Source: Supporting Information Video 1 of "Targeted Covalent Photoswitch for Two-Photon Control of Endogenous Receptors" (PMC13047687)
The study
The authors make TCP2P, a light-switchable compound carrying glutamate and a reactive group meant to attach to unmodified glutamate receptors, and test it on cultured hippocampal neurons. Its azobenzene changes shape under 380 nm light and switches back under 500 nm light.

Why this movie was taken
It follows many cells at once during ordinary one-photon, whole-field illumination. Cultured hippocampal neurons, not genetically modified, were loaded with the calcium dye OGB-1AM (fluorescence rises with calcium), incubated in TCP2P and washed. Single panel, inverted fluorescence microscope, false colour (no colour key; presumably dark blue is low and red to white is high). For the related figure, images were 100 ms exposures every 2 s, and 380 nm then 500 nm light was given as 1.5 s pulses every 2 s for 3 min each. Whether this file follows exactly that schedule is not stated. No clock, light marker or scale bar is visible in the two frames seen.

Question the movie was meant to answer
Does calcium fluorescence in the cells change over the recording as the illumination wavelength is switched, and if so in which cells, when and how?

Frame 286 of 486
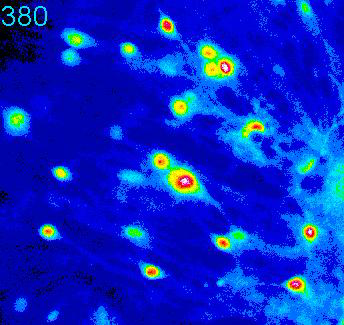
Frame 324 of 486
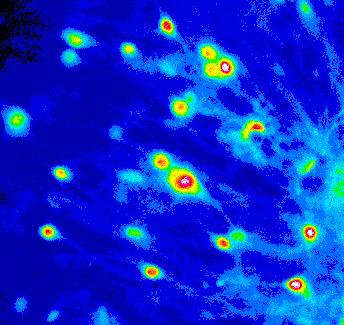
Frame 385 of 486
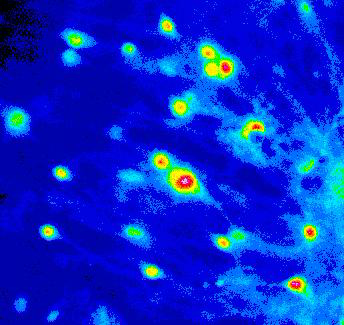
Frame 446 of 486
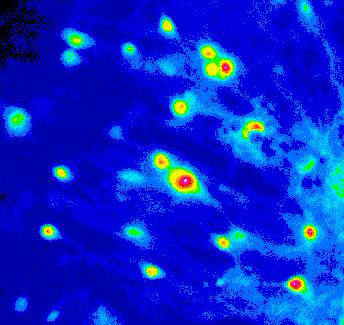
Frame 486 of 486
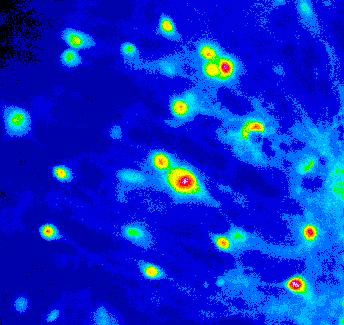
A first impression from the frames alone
Calcium stays raised long after the 380 label ends, with a dip and slow rebound in one cell. Seen: both somata start dim, jump under 380 and never return to their starting level. One keeps almost all its gain to frame 486. The other drops around frames 333-347, then recovers part of that fall with no 380 label in view. Known: sustained glutamate receptor activation can cause a delayed failure of calcium clearance, and receptors can recover from desensitisation. Inference: this could be glutamate still docked, a cell-autonomous latched state, or impaired extrusion. The dip and rebound are hard to explain by bleaching or one-way dye loss. Two neighbours exposed to the same light recover differently, so photoswitch kinetics alone are unlikely to set the residual.

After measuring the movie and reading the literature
Nerve cells' calcium stays high after violet light
Seven of nine nerve cells that responded to violet light kept more than half of their raised calcium signal until the recording ended, by very different amounts from cell to cell, which the source paper already plots and explains; the small later rise in one of them is no bigger than ordinary drift.

Two parts of the observation must be separated. The lasting rise is real. The rebound is measurable but not larger than ordinary drift.

Two isolated, dim cell bodies brighten while the 380 label is on (frames 187-323) and never return to their starting level. With the false colours turned back into levels and local background removed, the upper cell (A) keeps 95% of its end-of-violet gain. The lower one (B) keeps 79%: it falls, bottoms near frame 375, then regains about a third of the loss.

The pair is not special. Nine cells respond, and 7 of 9 keep more than half, ranging from 7% to 95%. The same 7 end well above any of eight non-responding cells; H barely does, K does not.

The rebound fails its control. Measured the same way before any violet light, 2 of 17 cells rise as much as B later does, and one cell that never responded climbed more than B over the same late frames. B did not simply come into sharper focus, because its outline widened, but a depth change is not excluded. Only E climbs more than every pre-light case, and only slightly more than that non-responder.

The likely biology is ordinary, though untested here: there is no blocker, no viability dye and no calcium control for violet light alone. Minutes of receptor activation load a neuron with calcium that takes long to clear. Green light also leaves part of the free switch head in its active shape, 28% against 10% in the dark. Against this second cause, firing returns to baseline under green light after short stimuli. Recovery from desensitisation is disfavoured because cyclothiazide was added to prevent it. At the switch, the slope turns down more in 9 of 9 responders than in any non-responder, which argues against general failure of clearance, although A's net fall is within drift.

The paper already has this. Figure 3 reports partial recovery and a significant residual, and ascribes it to influx exceeding the pumps. Its nine traces appear, by eye, to be these nine cells, including the flat one and the one that dips and climbs. The spread and the climb are drawn but not discussed. The other movie ends with its light label on, so it cannot test persistence. Persistent, cell-dependent calcium is also known with bath glutamate.

Receptor blockers that fail to lower the residual, with later death of the climbing cells, would change this verdict.

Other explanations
1. Delayed failure of calcium clearance. For: E climbs most (+0.75, 1 of 9) and B climbs. Against: 9 of 9 slopes turn down at 324, no abrupt late jump. About 5-10% overall, perhaps 15% for E; no viability test. 2. Recovery from receptor desensitisation causing the rebound. Against: 50 uM cyclothiazide was added to prevent it; kainate receptors are less covered (established knowledge). About 5%. 3. End of 500 nm light causing the rebound. The movie has no 500 label; mapping the figure's green box puts the end near frame 460 (inference). Against for B: slope +0.45 before and -0.25 after. For: D (+2.45), E (+1.57) and G (+1.0) are steeper after 462, but so is n8 (+1.85), so shared drift is as good. About 10%. 4. Artefact. Residual: rings flat, shift 0.2 px or less, 7 of 9 exceed all non-responders; under 5%. Rebound: depth change cannot be excluded, since lateral size alone is a weak focus test; about 30%, overlapping with the drift reading. 5. 380 light alone. Untreated and no-tail controls are electrical and last seconds (S29, S32); no 1P calcium control; about 5%, not excluded. 6. Permanently latched, cell-autonomous state: the movie ends with A still high, so it cannot separate slow from permanent; untested.

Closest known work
PMC13047687 (source, opened) is nearest: the same recording and residual, with an explanation; left over is only the undiscussed cell-to-cell spread and a climb not beyond drift. PMC7333232 (passages opened): hippocampal neurons, 1 uM glutamate returned to baseline in about 5 min, 3 uM decayed slowly, 10 uM plateau did not revert in 15 min; same graded persistence, but glutamate stayed in the bath. PMC6769071 (passages opened): single cortical neurons either recover or show an irreversible secondary rise after glutamate removal; same split, stronger insult. PMC6385291 (passages opened): related tethered switch, 'reversible' responses, warns that sustained influx could be toxic; uses expressed receptors. PMC4961765 (searched within): earlier targeted covalent photoswitch; my terms found nothing on residual calcium.

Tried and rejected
Repeated frames: none. Lateral drift: 0.2 px or less. Ring subtraction: small changes. Sharper lateral focus for B: rejected, radius grew. Same rebound statistic on pre-light frames in 17 cells: 2 of 17 reach B's value, so the rebound is not established. Late-period control in 8 non-responders: 1 exceeds B, n2 rises 0.13, others near zero. A whole-field step up at 324 (about 0.15 level) coincides with the wavelength change and partly fades, which may inflate the early falls slightly; rings around A and B change only about 0.1. Second movie: no off period.

